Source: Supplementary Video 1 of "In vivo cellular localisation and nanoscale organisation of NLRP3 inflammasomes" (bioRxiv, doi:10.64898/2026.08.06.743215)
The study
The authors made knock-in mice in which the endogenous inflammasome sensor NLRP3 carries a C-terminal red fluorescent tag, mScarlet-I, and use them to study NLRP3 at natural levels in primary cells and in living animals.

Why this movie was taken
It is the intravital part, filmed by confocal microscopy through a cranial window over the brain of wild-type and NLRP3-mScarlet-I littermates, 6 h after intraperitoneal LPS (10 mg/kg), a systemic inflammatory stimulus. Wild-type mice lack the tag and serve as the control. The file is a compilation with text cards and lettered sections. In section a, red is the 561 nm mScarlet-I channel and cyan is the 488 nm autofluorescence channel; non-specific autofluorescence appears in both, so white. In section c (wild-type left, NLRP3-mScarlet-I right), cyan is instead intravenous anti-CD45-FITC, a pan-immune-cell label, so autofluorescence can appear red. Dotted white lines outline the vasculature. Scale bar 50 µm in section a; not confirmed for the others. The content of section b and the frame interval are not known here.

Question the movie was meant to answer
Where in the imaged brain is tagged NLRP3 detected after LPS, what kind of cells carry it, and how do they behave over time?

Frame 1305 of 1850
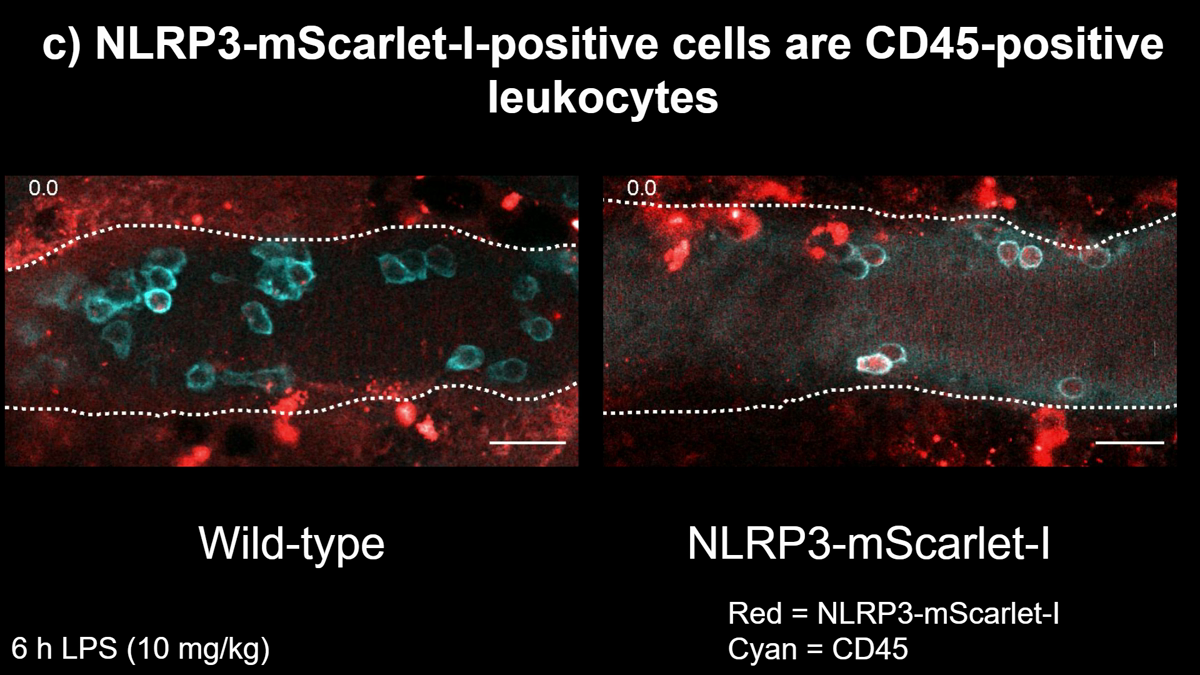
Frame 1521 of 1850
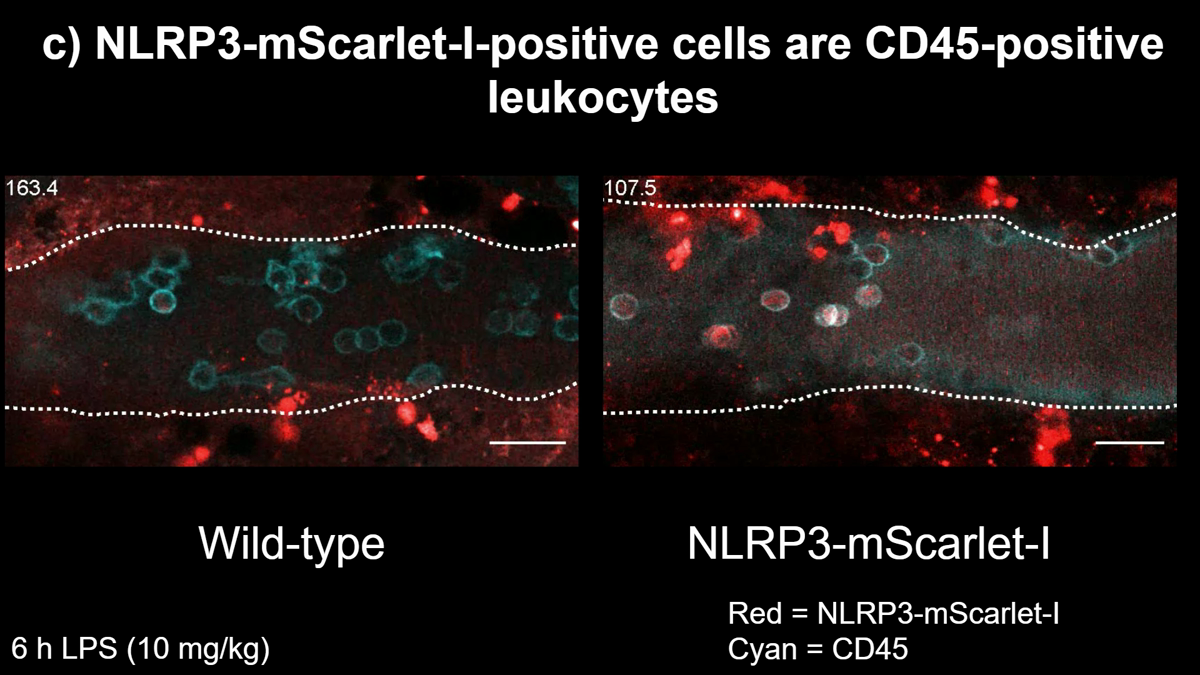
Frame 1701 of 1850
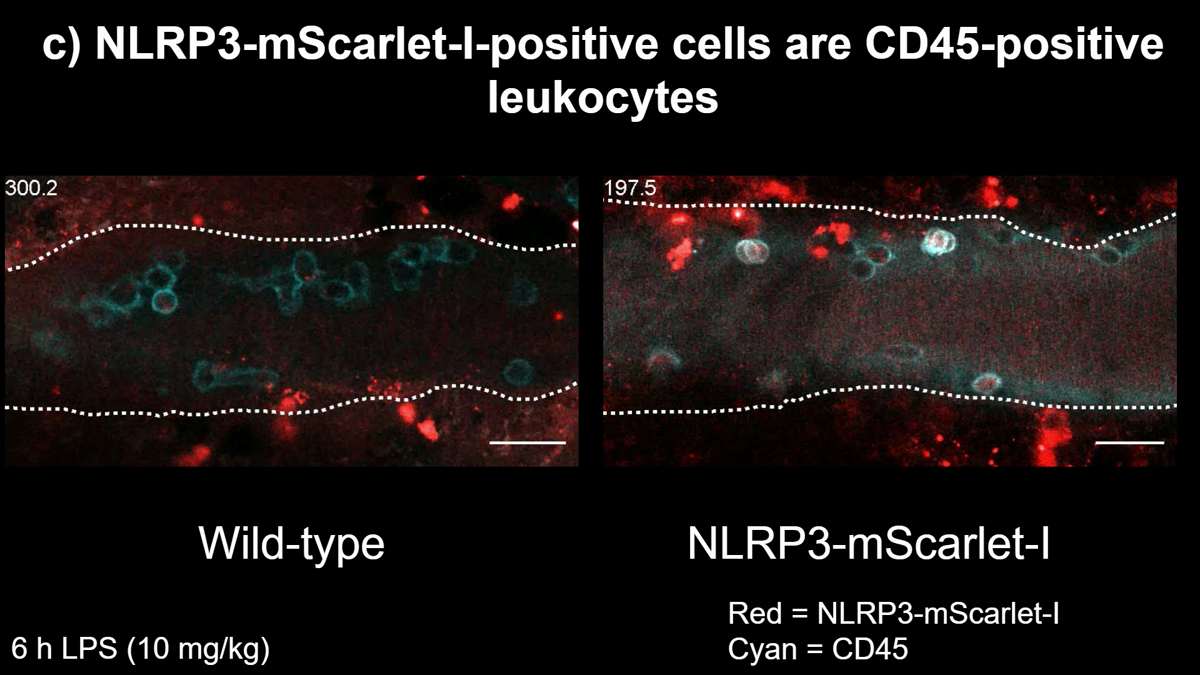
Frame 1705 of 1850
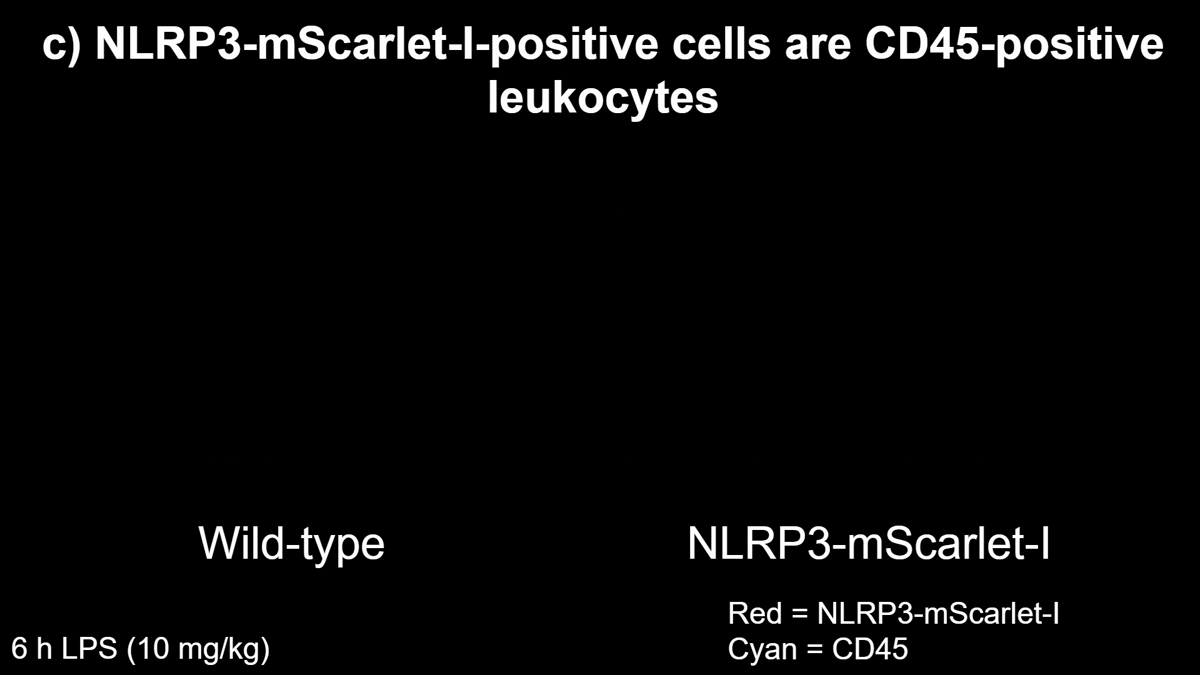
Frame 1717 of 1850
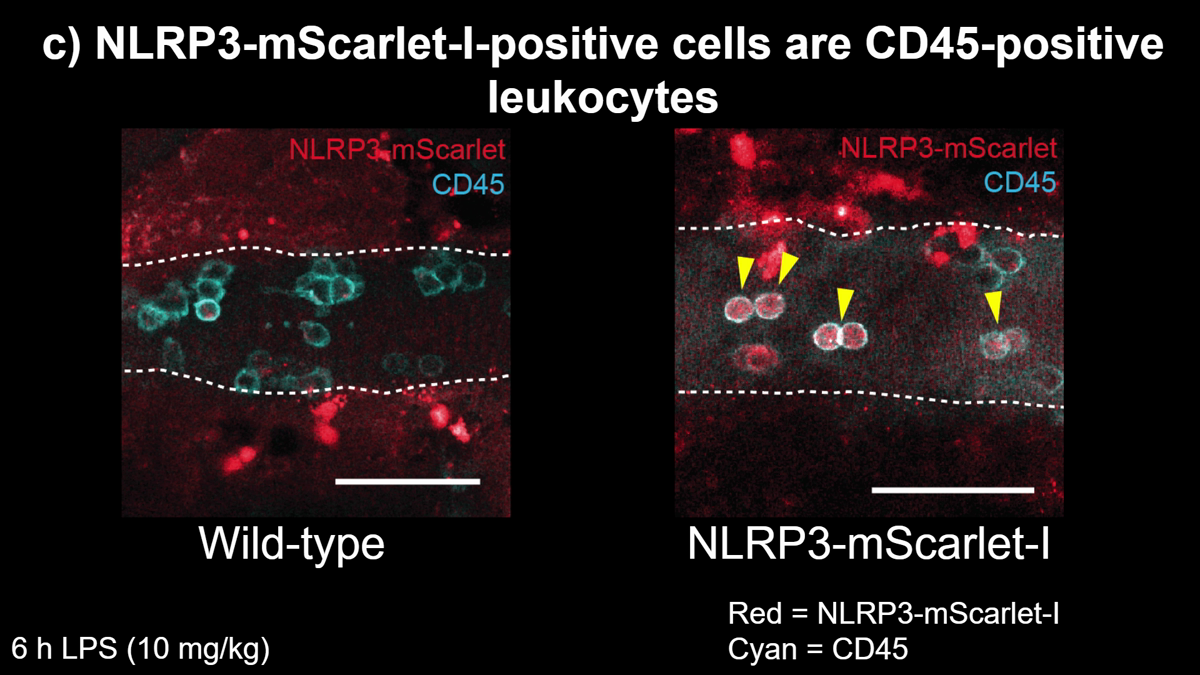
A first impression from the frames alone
NLRP3 content appears to track motility state: travelling leukocytes are NLRP3-rich, long-held ones mostly NLRP3-low. Seen: CD45-rimmed cells that stay through most of the recording have little mScarlet-I inside, already at clock 0.0, while most cells travelling through at 107.5 and 180-197.5 have clear interior signal. Exception: one NLRP3-bright cell is held for about 70 units before it rolls. Inference: if moving cells are recorded more than once per averaged image, each copy is dimmed, so the real contrast could be larger than it looks. Possible causes are different lineages with different adhesion, leukocytes that arrested before NLRP3 rose, loss of NLRP3 after arrest, or bleaching before recording began. Only a handful of cells are involved.

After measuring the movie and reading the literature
Stuck brain-vessel leukocytes were mostly NLRP3-poor
In one inflamed brain vessel of one mouse, six of the seven measured white blood cells already stuck to the wall at the start showed little of the inflammasome sensor NLRP3 while most cells rolling past showed plenty, but bright cells also stick and fade while imaged, so different cell types or earlier bleaching explain it at least as well as any link to movement.

Six hours after systemic LPS, leukocytes in the mouse brain's surface vessels roll and stick. The first reader noticed that stuck cells in the CD45-labelled vessel carried little NLRP3-mScarlet-I while passing cells carried plenty.

The contrast is there, in one vessel of one mouse. Six of seven measured cells held from the start had interior red of -18 to 14 units relative to plasma; the seventh read 142. Of 24 linked moving tracks, one was as low, and the median was 72. The same detector on wild-type movers gave a median of 3, so the movers' red is mostly tag if the panels are displayed alike. Movers are two-frame averages and often appear as two faint copies, so they are underestimated. Not all measurements favour the contrast: the nine clear-ring mover tracks are dimmer, 8 to 72, and adding the bright and slow cells to the held group weakens the difference to P=0.043.

A rule tying NLRP3 to movement fails. Bright cells stop in this vessel, a red cell is held throughout section a, and arrested cells are red at 12 h (Fig 8e). Those other clips lack CD45, so low held cells would be invisible, and the contrast cannot be replicated.

What makes the held cells low is untested. Bright held cells lose about half their red in roughly a minute. In the first, integrated red fades somewhat faster than FITC (time constants 86 and 114), its interior pixels fade equally, and its rim FITC hardly fades. I first took equal fading as evidence against bleaching; these tests do not uphold that. Roughly 160 to 400 seconds of earlier, unrecorded exposure could have darkened the held cells, depending on the fit.

I still slightly favour mixed lineage, at about even odds. After LPS, fewer than half of blood CD45+ cells are NLRP3-positive, nearly all of those being neutrophils (Supp Fig 10f), and lymphocytes lack the tag (Fig 7k). The held cells may be lymphocytes or low-NLRP3 monocytes, but no lineage marker was imaged.

The paper says adherent and rolling CD45-positive cells co-localise with NLRP3; Supplementary Fig 11 shows the red-poor wall group without comment. The nearest outside paper opened, PMC9734191, links loss of NLRP3 to faster rolling through the endothelium, not to per-cell content. I found no per-cell comparison in a limited search.

What remains is modest: in this vessel, not every adherent leukocyte is visibly NLRP3-positive, and fading must be controlled before it means more. First-exposure imaging with lineage labels would settle it.

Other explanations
1. Bleaching before the clip began, with or without FITC re-labelling: about 38%. For: the bright held cell's integrated red falls 86k to 45k units by clock 58 (tau 86) and FITC 85k to 52k (tau 114), so red fades faster; by rim pixels FITC barely falls (97 to 91), although by interior the two match (tau 101 and 96). From that cell's red, the held-low cells would need about 160-280 s of earlier exposure or 220-400 s by another fit. With A1's own FITC tau of 202, their starting CD45 rims would have been 129-253 (three cells calculated), overlapping fresh arrivals at about 130-180. Against: with the bright cell's integrated FITC tau, starting rims would be 246-752, implausibly high; the earlier exposure is unrecorded; 12 h arrested cells fade much less, though settings may differ. Fading of held bright cells within the clip is seen.
2. NLRP3 loss after arrest, or arrest before NLRP3 rose: about 6%; untested.
3. Focus, crosstalk or depth as sole cause: about 4%. Clear-ring movers are less bright, but WT movers read about 3.
4. NLRP3 level itself sets adhesion: about 2%; no test.

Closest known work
Nearest opened: source preprint 10.64898/2026.08.06.743215, same cells and lineage data. Left as new: only the uncommented observation that 6 of 7 initially held CD45+ cells in its one CD45-labelled tagged vessel are NLRP3-low.
PMC9734191 (opened, passages): Nlrp3-/- mice have faster leukocyte rolling in mesenteric venules, through less IL-1beta and endothelial activation. Same: NLRP3 and rolling. Differs: whole-animal knockout, no NLRP3 level per cell.
PMC9128835 (opened, passages): i.v. anti-CD45.2 marks rolling, crawling and adherent cells in cortical venules. Same label and behaviours; no NLRP3.
PMC5722985 (opened, passages): repeated LPS recruits monocytes, neutrophils and CD11b-negative CD45hi lymphoid cells to brain; no motility.
PMC8485030 (search result only): crawling patrolling monocytes; a lead.

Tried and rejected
Rule that held cells are NLRP3-low: rejected (1 of 7 held from the start is bright; further bright cells stop later; section a and 12 h cells). My first argument that equal fading of both dyes excludes bleaching: withdrawn after checks gave tau 86 versus 114 by integrated signal and almost no FITC loss at the rim; only interior pixels agree, and the cell also changes shape. In-clip bleaching as sole cause: rejected, since held-low cells are dark at the first frame. Bleed-through as the source of movers' red: disfavoured by WT movers, unless panel scaling differs. Temporal-median subtraction removes held cells, so local-lumen values were used. Static masks in section a mix turnover with fading, and local windows still can. One red WT cell (160,300) shows a single red leukocyte is not proof of tag.

